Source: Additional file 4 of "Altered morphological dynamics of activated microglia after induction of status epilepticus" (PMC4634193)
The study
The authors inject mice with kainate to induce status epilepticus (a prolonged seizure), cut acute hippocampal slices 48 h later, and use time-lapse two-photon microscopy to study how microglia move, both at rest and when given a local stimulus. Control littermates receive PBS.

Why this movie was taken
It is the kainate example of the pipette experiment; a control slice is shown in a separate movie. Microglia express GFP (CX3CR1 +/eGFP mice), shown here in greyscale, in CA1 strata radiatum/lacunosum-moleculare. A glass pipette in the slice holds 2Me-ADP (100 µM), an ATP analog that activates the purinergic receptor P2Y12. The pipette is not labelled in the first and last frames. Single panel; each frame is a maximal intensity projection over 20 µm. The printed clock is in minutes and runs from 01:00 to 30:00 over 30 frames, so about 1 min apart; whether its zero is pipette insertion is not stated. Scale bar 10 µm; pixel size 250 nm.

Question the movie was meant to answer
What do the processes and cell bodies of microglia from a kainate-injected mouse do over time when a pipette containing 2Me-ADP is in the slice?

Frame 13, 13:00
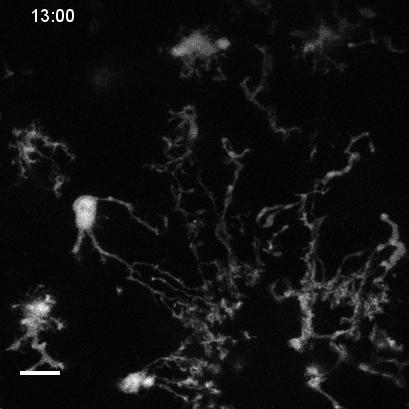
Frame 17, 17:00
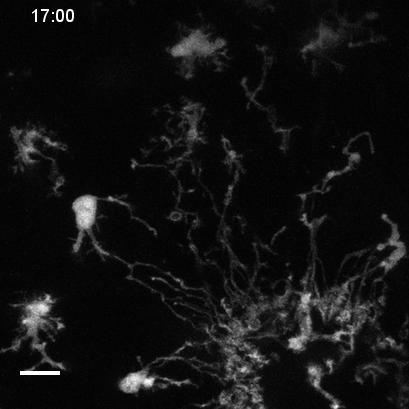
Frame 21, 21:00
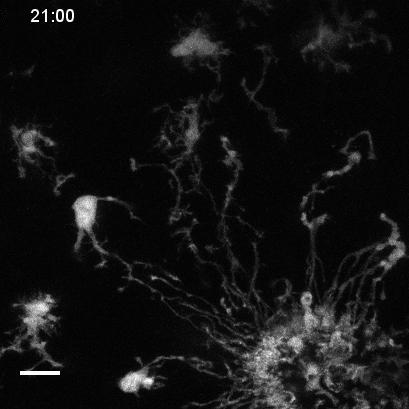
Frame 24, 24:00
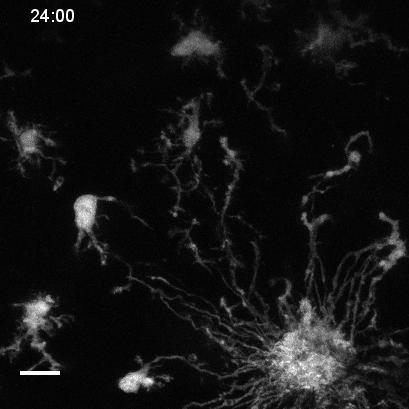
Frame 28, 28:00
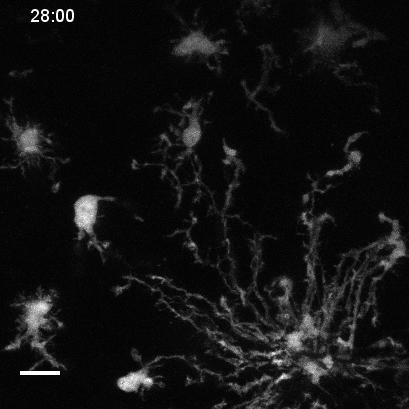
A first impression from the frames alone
Microglial processes keep curling round one fixed spot for about 20 minutes while their attachment and direction of wrapping change. Seen: around frames 10-16 a curl leaves the stalk's side branch and arcs round the far side of a dark, roughly 5-6 µm spot. At about frames 21-28 the arc lies on the other side of the same spot and its stem runs down to the cluster. By frames 29-30 it is a closed ring. The spot moves by only about 1-2 µm, judged by eye. The wrap neither joins the convergence nor disappears with the dispersal. Inference: an arc that changes side and stem while its centre stays fixed suggests an unlabelled round object (dying cell or fragment, thin vessel, bouton cluster) more than a tip curled by chance. It would also mean that a local cue can compete with the P2Y12 cue. No cargo or uptake is visible, and two different processes may have overlapped in projection.

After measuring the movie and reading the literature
Immune-cell branches keep circling one dark spot
At one site in one movie, while most visible branches of brain immune cells rushed to a drug-filled pipette and began to disperse, a small arc of branch stayed curled round the same dark spot for about 20 minutes and ended as a ring; whether anything is inside is unknown.

This is one site in one movie, and the key test, single planes with a label for what lies inside, cannot be run on these files.

Microglia in this kainate slice send branches to a P2Y12 agonist, pack round it and start to thin out. Beside that cluster a thin arc grows from the tip of a side branch at frame 10 and curves round a dark spot. In 21 of 21 frames a fitted circle keeps its centre within 0.4 x 1.0 µm, with a mid-wall diameter of 4.3-5.5 µm, while a reference soma drifts by at most 0.2 µm; at frame 30 the circle is closed. The fit was seeded near the site. The first reader's main description holds: the left wall brightens to frame 15, is gone at 21-22 and is back at 30, while the top thickens later. The stem changes by eye from the side branch to a strand rising from the cluster.

What is inside is unknown. The core is as dark as empty tissue in frames 10-27, so the wrap is mostly an arc or sleeve; it fills in briefly in frames 28-29. Arc segments lost and regained on one circle suggest a fixed object, such as a fragment, a swollen neurite or a capillary. I give that 0.5. Two results speak against it. Before frame 10 the branch tip projected over the same place, so an object there must have lain above or below it. And though the site far exceeds a random-shift null (20 of 22 frames against 5 at the 99th percentile), four other sites, by eye ordinary gaps between branches, score as highly. Chance overlap in projection and an empty loop remain possible.

Cup- and ring-like endings are common: many in the control pipette movie, mostly brief or moving, and one here in frames 9-12. None of the 3 other movies shows a clear 20-minute fixed wrap, but the laser movies are too short and the control changes zoom, with its persistent detector hits unchecked by eye. Nothing here links the wrap to kainate.

The paper does not describe it; it notes only that some processes stop, retract or scan, and a hook is just visible in Fig. 3A at 25 min. Nearest known are claw-like phagocytic cups lasting 6-9 min on average; wrapping of axons, pouches round apoptotic cells and capillary wrapping are also known. What is left as new is one long wrap beside an agonist source with a change of stem. That a local cue outcompetes the agonist is untested; a mechanical snag would look the same.

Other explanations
1) Cup- or loop-shaped process tip with nothing inside, left behind by the front (0.25). For: cups and rings are common in the control and elsewhere in this movie, the spot held a branch tip just before. Against: those followed by eye are brief or move. 2) Two or more processes at different depths overlapping in projection (0.2). For: 20 µm projection, change of stem and of bright side, stable gaps elsewhere. Against: same radius and centre before and after, smooth curvature by eye. 3) Drift or frame artefact (<0.05). Against: drift <=0.2 µm, no repeated frames. Within the favoured class, not separable here: 4) capillary in cross-section, fits size and open core; microglia wrapping capillaries are reported; 5) dying cell or fragment, plausible 48 h after kainate, but no shrinkage, death label or cargo movement is seen.

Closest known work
Nearest: PMC7250868 (opened): two-photon slices of CX3CR1-GFP mice; claw-like phagocytic cups lasting 8.5 ± 1.6 min in activated and 5.6 ± 0.7 min in control microglia. Same: cup-shaped process ends in time-lapse. Differs: spinal cord, nerve injury, no agonist source. Left as new: one wrap of >=20 min beside an agonist source with a change of stem. PMC4916329 (opened): processes migrate to and wrap swollen axons; labelled axon, cortex. PMC5237828 (opened): P2Y12-dependent convergence on dendrites after kainate; no ring beside a pipette. PMC4881984 (opened): apoptotic cells engulfed by terminal-branch pouches after kainate; pouches identified with nuclear stain. PMC8421455 (opened): microglia that wrap capillaries, interaction partly P2RY12-dependent.

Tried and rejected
Two loose ring detectors saturated at many sites; the stricter one with a random-shift null still left four other persistent sites, so uniqueness is not claimed. My own reading that the right wall is present throughout was withdrawn: the same sector is equally bright before the ring because of the side branch. Drift rejected. The f9-12 ring was not counted as a repeat: larger, signal inside, about 4 frames. Not run: circle fit with an unseeded window, and visual check of the control's persistent detector hits.

